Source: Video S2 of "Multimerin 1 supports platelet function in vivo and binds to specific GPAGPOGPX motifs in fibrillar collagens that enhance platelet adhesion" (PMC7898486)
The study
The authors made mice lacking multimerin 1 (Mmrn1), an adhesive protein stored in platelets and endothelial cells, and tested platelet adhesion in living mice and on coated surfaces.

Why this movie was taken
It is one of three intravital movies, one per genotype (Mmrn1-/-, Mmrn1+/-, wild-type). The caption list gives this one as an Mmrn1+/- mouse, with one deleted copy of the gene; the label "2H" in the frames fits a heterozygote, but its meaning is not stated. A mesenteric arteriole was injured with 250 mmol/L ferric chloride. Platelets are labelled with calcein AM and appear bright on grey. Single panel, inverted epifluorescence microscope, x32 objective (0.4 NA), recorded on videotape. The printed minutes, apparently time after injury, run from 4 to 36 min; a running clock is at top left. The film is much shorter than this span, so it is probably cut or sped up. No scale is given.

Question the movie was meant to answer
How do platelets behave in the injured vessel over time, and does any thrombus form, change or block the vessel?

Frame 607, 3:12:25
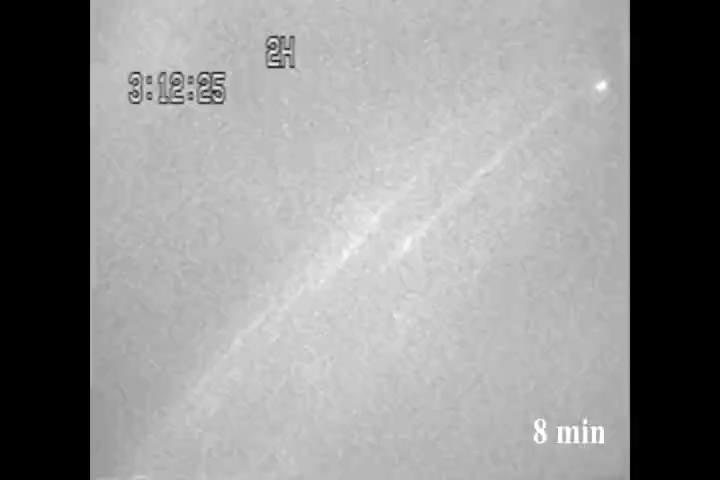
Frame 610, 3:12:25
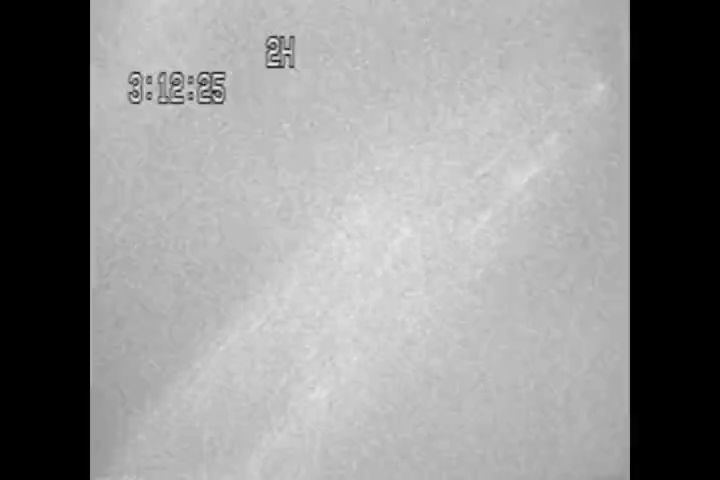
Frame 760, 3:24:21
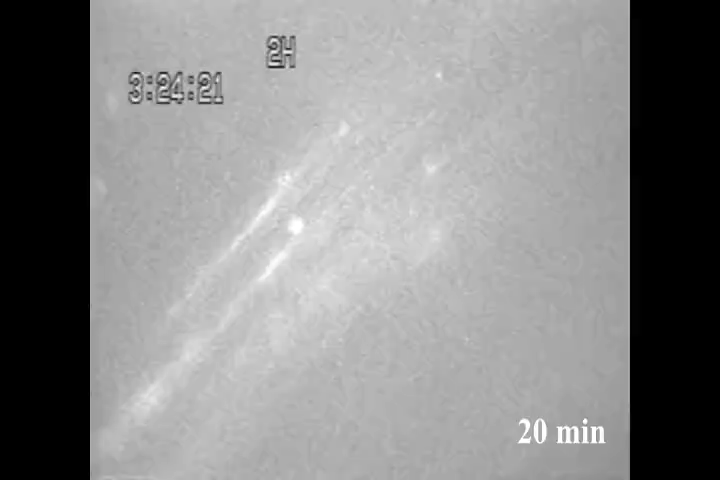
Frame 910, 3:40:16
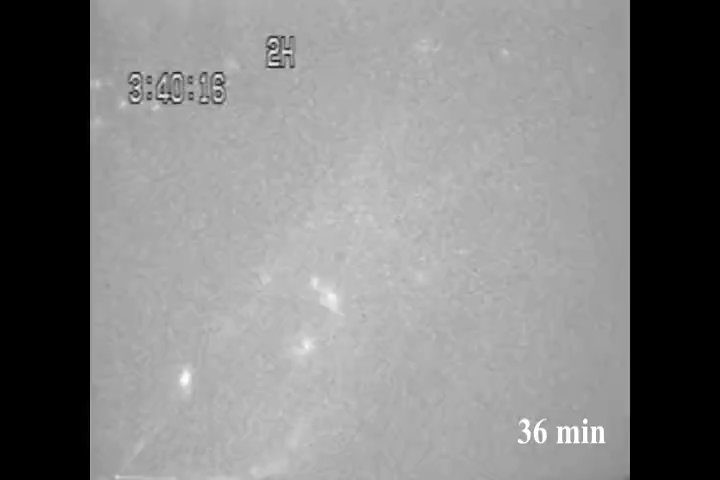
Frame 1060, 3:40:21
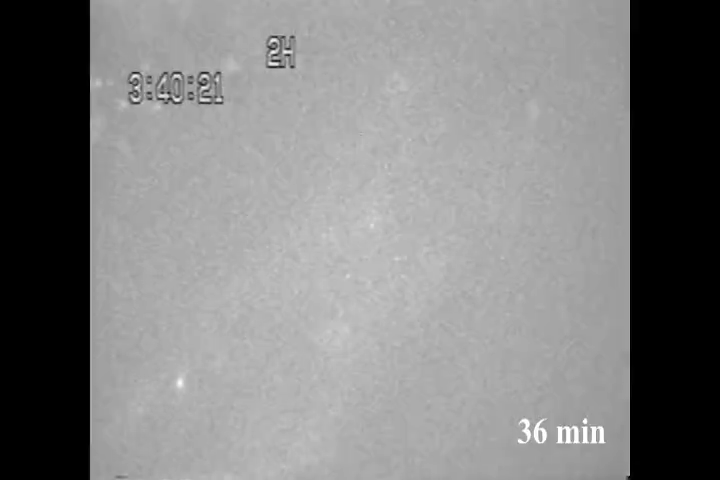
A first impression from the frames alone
Compact, slow bodies become common late without any wall thrombus growing. Seen: at 4 min the lumen holds mainly axial streaks, and at 8 min only occasional compact bodies. At 20 min many sheets show several round, unsmeared bodies at once, and at 36 min they still appear. None builds a lasting mass. Known: ferric chloride injury activates endothelium and recruits leukocytes, and calcein AM can label any live cell that takes it up. Inference: the late bodies could be emboli shed upstream, white cells carrying label, or platelet-leukocyte clumps. If they are emboli, the injury is making aggregates that fail to anchor rather than failing to activate platelets. The vessel edge lies at a different angle from 20 min, so view or focus may contribute.

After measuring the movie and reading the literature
Late bright bodies stick briefly, then leave
In one recording of one injured mouse vessel, small bright bodies that nearly stop, usually for under a second, and then disappear are almost absent at 4 and 8 minutes but common at 20 and 36 minutes, and this same recording was published under two different genotypes.

Untested first: no marker, upstream field, depth reading, second late vessel or settled genotype is available, so cause and cell identity stay open.

The reader's observation holds in this one recording. Compact bodies average 0.32 and 0.49 per frame at 4 and 8 minutes, and 3.43 and 2.32 at 20 and 36 minutes. Removing fixed objects leaves 0.01, 0.22, 2.51 and 1.10. Added synthetic bodies are recovered 87-100% of the time, so haze does not explain the early lack. Fixed bright area never exceeds 0.14% of the field, against 5% in the wild-type film. The rise is smaller at a lower threshold, and the 36 minute clip is uneven: its one-second blocks overlap those at 8 minutes.

Slow tracks number 0, 2, 38 and 23 in the four clips. They last a median 0.3-0.4 seconds and creep mostly toward lower left, beside fast streaks. Their brightness stays level, and usually little remains 0.2 seconds after loss, though in 26% and 17% of late tracks much does. I infer brief wall contact and release. These are a minority of tracks (38 of 181, 23 of 86); about half of all late tracks last a single frame, so passing bodies, including emboli, may be common too. One body at 36 minutes held fast for most of the clip, and one at 8 minutes stopped for over a second.

Platelets, small aggregates and white cells all remain possible. Focus is unlikely to be the whole cause, because streak width is similar and detectors for blurred bodies find no slow tracks at 4 minutes, but view and texture do change.

The firmest result is about the control. Video S1, captioned Mmrn1-/-, shows the same clock and vessel as Video S2, captioned Mmrn1+/-. Of 598 frames, 325 match above r=0.45, and 322 of these sit within one frame of a clip's main offset, with correlations up to 0.90; median best matches to the wild-type film are 0.12-0.15. The 8 minute clip matches least often (24 frames). It is one recording under two genotypes; why is unknown. '2H' is on the wild-type film too, so it does not identify a heterozygote.

The paper already says small aggregates dissociate, and Figure 2A prints discrete bodies, most clearly at 8 minutes in the +/- row, against a general late rise. What remains new is a time count and arrest behaviour in one vessel: a case of known unstable adhesion. Next: recover the tapes, then use platelet and Ly6G markers at fixed focus.

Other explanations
1. Emboli from upstream. As freely moving bodies: unlikely for the 61 slow tracks, but possible for many of the 96 (20 min) and 39 (36 min) single-frame tracks. Emboli that re-attach briefly are fully possible. About 15-20% as the main source; no upstream view.
2. Leukocytes carrying calcein: about 35-45% for identity. For: late onset, creep, cell-like size if the vessel is near 100 um wide (assumed). Against: arteriole, short dwells. No marker, so undecided.
3. Focus or view change: about 20% as main cause. For: vessel edge shifts, static texture sd 0.75 at 36 min against 0.45-0.49, streak contrast falls to 1.48 from 2.26-2.64. Against: streak half-width 3.5, 3.8, 4.0, 3.8 px; sharp arrested body at 8 min; coarse detectors find 0 slow tracks at 4 min. A wall plane far out of focus early is not excluded.
4. Slower flow: under 10%; streaks stay near-horizontal in the kymographs, though blood velocity was not measured and streaks are fewer at 36 min (0.17 per frame against 3.03 at 4 min).
5. Repeated frames: rejected; none among kept frames.

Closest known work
Nearest: PMC7898486 (source; opened). Same assay; already reports weak adhesion and dissociating small aggregates. Left as new: the count against time and the arrest-creep-loss behaviour, in one recording, plus the duplicated film.
PMC4284388 (passages opened): GPIb-VWF translocation without firm adhesion; VWF-/- mice have reduced ferric chloride thrombi and, in veins, frequent embolization. Same kind of unstable adhesion; different gene, and the passages read give no late rise.
PMC4876317 (passages opened): VWD 2B knock-in mice, aggregates in blood smears, no occlusion after ferric chloride. Different mutation.
PMC3733958 (passages opened): calcein platelets in the same vessel type, neutrophil cathepsin G promotes thrombus. Does not show these bodies in the passages read.
PMC12396298 (passages opened): integrin-free platelets still adhere to VWF at high shear.
PMC8037568 (search result only): platelet reporter also marking some leukocytes.
No correction notice for the source paper in one search.

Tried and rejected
Display with gain 1.4 saturated. First cross-film correlation ran out of memory; redone. Threshold 12 counted streak fragments and haze, so 18 was used; both are reported. Rejected: repeated frames, haze hiding early bodies. Weakened but not closed: focus change, slowed flow. Video S3 at 4 min gave 3.31 compact bodies per frame and 2.3 slow tracks per s; many bright features lie in tissue at lower right, and no lumen-only count was made, so it is not a clean negative and late onset is not shown to be special to mutants. Video S1 was withdrawn as a repeat once it proved to be the same tape. The earlier wording that bodies in general are nearly arrested was narrowed to the slow tracks.

